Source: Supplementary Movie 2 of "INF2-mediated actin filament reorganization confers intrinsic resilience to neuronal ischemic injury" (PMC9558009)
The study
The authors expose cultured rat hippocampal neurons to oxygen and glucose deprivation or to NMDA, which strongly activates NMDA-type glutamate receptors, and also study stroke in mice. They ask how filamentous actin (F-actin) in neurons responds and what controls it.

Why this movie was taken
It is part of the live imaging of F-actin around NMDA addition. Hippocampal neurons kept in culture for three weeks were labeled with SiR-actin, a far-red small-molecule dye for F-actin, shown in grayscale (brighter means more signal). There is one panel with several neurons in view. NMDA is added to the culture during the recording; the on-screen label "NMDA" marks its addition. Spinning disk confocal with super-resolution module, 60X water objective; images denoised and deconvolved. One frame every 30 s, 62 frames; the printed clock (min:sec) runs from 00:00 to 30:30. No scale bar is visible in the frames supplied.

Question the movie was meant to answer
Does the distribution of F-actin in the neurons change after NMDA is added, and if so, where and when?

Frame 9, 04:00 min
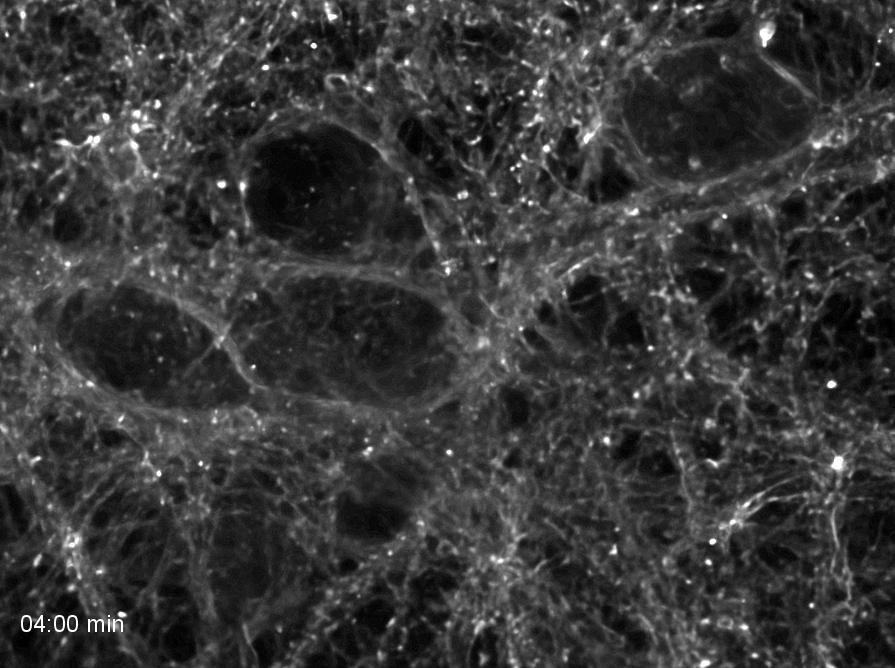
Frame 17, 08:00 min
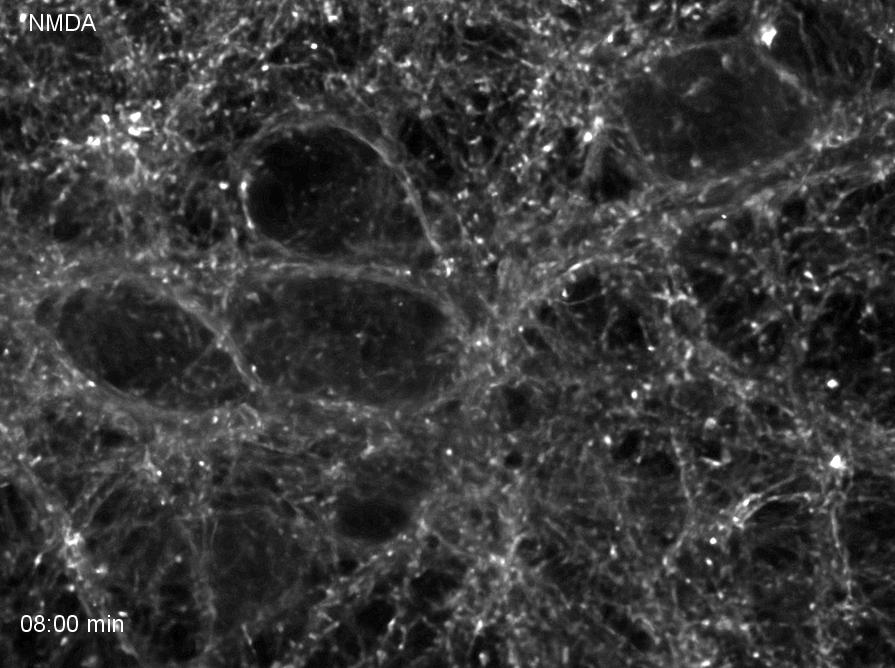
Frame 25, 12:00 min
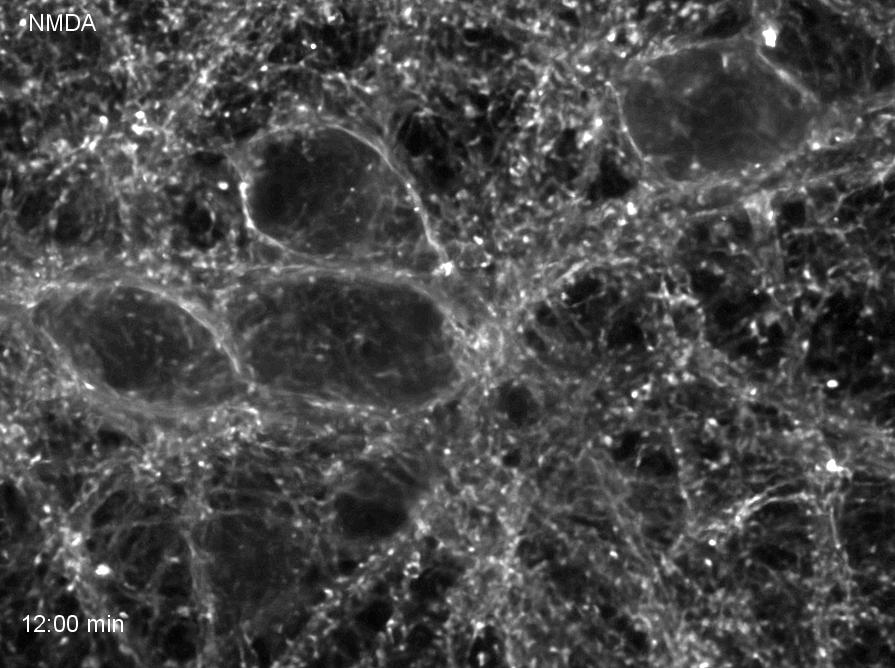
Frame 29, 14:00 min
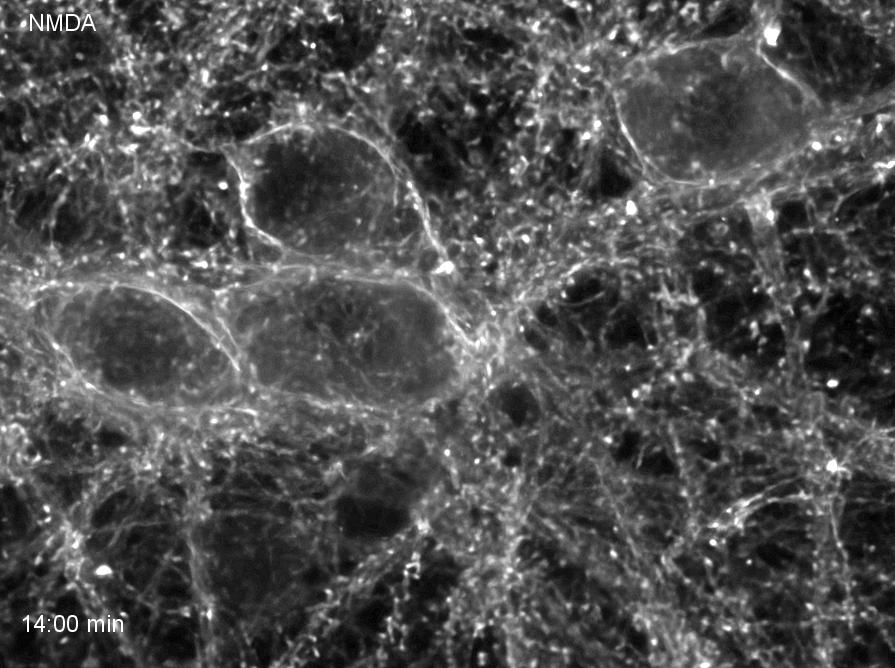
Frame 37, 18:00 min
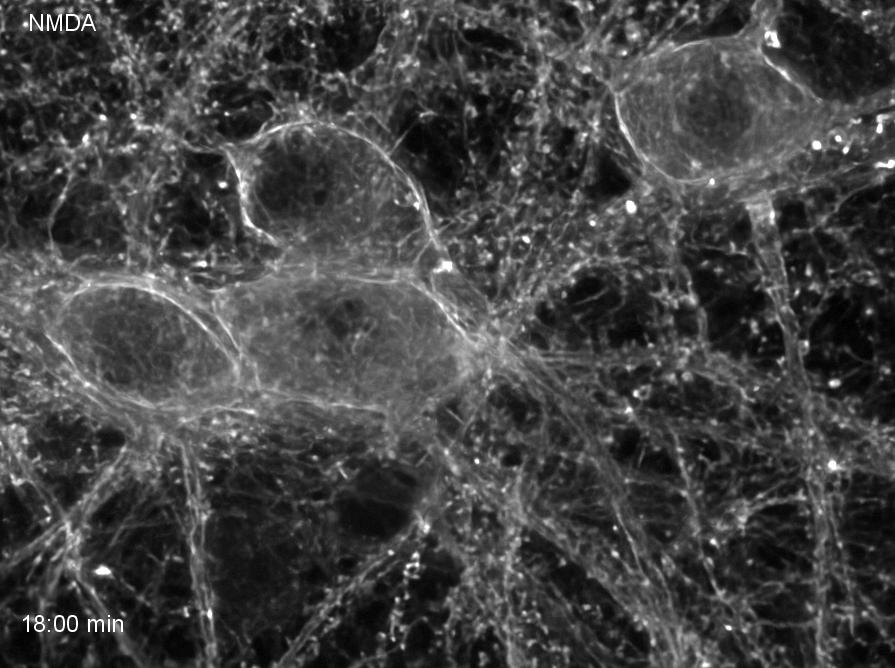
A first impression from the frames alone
Cortical F-actin rises first and the soma interior follows minutes later. Frames: the upper-left soma's rim strengthens from about 08:30 to 09:30, more than three minutes after the NMDA label, while its interior stays dim until about 11:00 to 14:00. The left, central and upper-right somata fill at about the same time. All this precedes the focus shift at 15:30. Knowledge: NMDA receptors open within seconds, and INF2-driven actin assembly in other cells starts within seconds, costs cortical actin and reverses within minutes (PMC5140269). Inference: a cortex-first, slow and lasting response suggests a calcium threshold, late calcium deregulation, or two separate assembly steps. Focus drift toward the cell base could mimic part of it.

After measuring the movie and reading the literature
Cell edge and interior actin brighten almost together
After NMDA, the actin signal at the edge and in the interior of four nerve cell bodies starts its main rise within about a minute of each other, and the impression that the edge goes minutes earlier comes largely from a small early change shared with the surroundings.

The question is whether NMDA builds actin first under the membrane of the cell body and only minutes later inside. A volume recording, calcium signal or vehicle control would be needed to settle focus and cause; none exists, so what follows is about timing in one movie and four somata.

The upper-left soma does gain a bright outline from about 08:30 while its interior still looks dark. Its left rim was in fact brightening by frames 12-13. But the interior brightened at the same step and in similar proportion: 16-21% at the rim, 13-24% inside, over frames 19-22, in four of four cells. Neuropil rose 9% too, just after image texture shifted between frames 16 and 17 in every quadrant. Focus or swelling may explain this step; neither is proven.

The main rise starts at about frames 22-24.5 in both places. Corrected for neuropil, onsets agree within 0.75 frame, under half a minute, in four of four. A lag test on a common frame set, able to recover imposed lags of one and two minutes, found no rim lead in any of the four cells: best shifts were -0.5, 0, 0 and -1 frame, zero or interior slightly first.

Some measurements point the other way. Contrast of the rim over its flanks turned upward before the interior's main rise in four of four, and the uncorrected rim reached half its rise 10-40 s earlier in four of four. That half-rise measure is biased against a rim lead. A lead of up to roughly 1-1.5 minutes therefore remains possible, though I think it unlikely; several minutes in any of the four is not supported.

In the other movie, one Lifeact soma, rim and adjacent interior rise together at frames 28-31; heavy saturation makes this weak.

The claim that the left, centre and upper-right somata fill together is also off: the centre starts about a minute later.

What stands is a delayed, lasting rise at cortex and interior in four of four somata. Interiors reach 2.8-3.3 times baseline by the end, and rise after the frame-32 plane change in four of four; rims do so in three of four. The paper already reports delays of 3-20 minutes and a 4-6 minute rise and contrasts this with calcium-mediated actin reset. All eight figures and two supplementary pages viewed show no rim-versus-interior timing. Calcium thresholds, deregulation and two assembly steps are untested. CK666 does not block actinification, which gives no support to a required Arp2/3 step.

The cortex-first, minutes-later claim is not supported; the remainder is ordinary actinification.

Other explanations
1. Small true cortical lead, up to about 1-1.5 min (about 20%). For: ridge contrast 4 of 4, half-rise 4 of 4, metric biased against a lead. Against: lag test 0 of 4, correction shrinks it to 0-1 frame, Movie 1 lacks it. Untested: z.
2. Cortical lead of several minutes through calcium threshold, late deregulation or two assembly steps (under 5%). Against: timing in 0 of 4 cells. Mechanism wholly untested; no calcium signal.
3. Focus change alone (about 5%). For: dips at 17 and 22, jump at 32. Against: interior did not jump at f21-22 (unchanged in A, B, D; 45 to 43 in C); C starts later in the same plane; interior continues to rise after f32 in 4 of 4.
4. Swelling: may contribute. Ridge position shifted by about 1-4 px, not separable from focus; in Movie 1 the edge moved out about 8 px from f31.

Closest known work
Nearest: PMC9558009 (source, opened): same event, delay, speed, persistence. Left over: only the rim-interior timing (no lag of minutes), a null result.
PMC5140269 (opened by passages): INF2 filaments at ER within seconds while cortex is lost, reversing in minutes. Here rim and interior both rise and persist; the source paper already notes different dynamics.
PMC3758302 (opened by passages): NMDA stiffens cortical neurons, maximum at 2-5 min, then softening; attributed to pressure plus submembrane actomyosin. Mechanical, no actin order.
PMC9313431 (abstract only): delayed calcium deregulation; bears only on the untested mechanism.

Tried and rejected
First-above-threshold frame as main-rise onset (caught by the shared early step). Ridge-minus-flank half-rise (wide: A -0.41 to 4.38 frames), although its hinge went against my reading and is reported. First lag regression used unequal frame sets and one sign only; replaced by a check. Block-correlation step score: only the f32 jump stands out. Movie 1 soma mean (saturated); low percentiles and the right edge used instead.

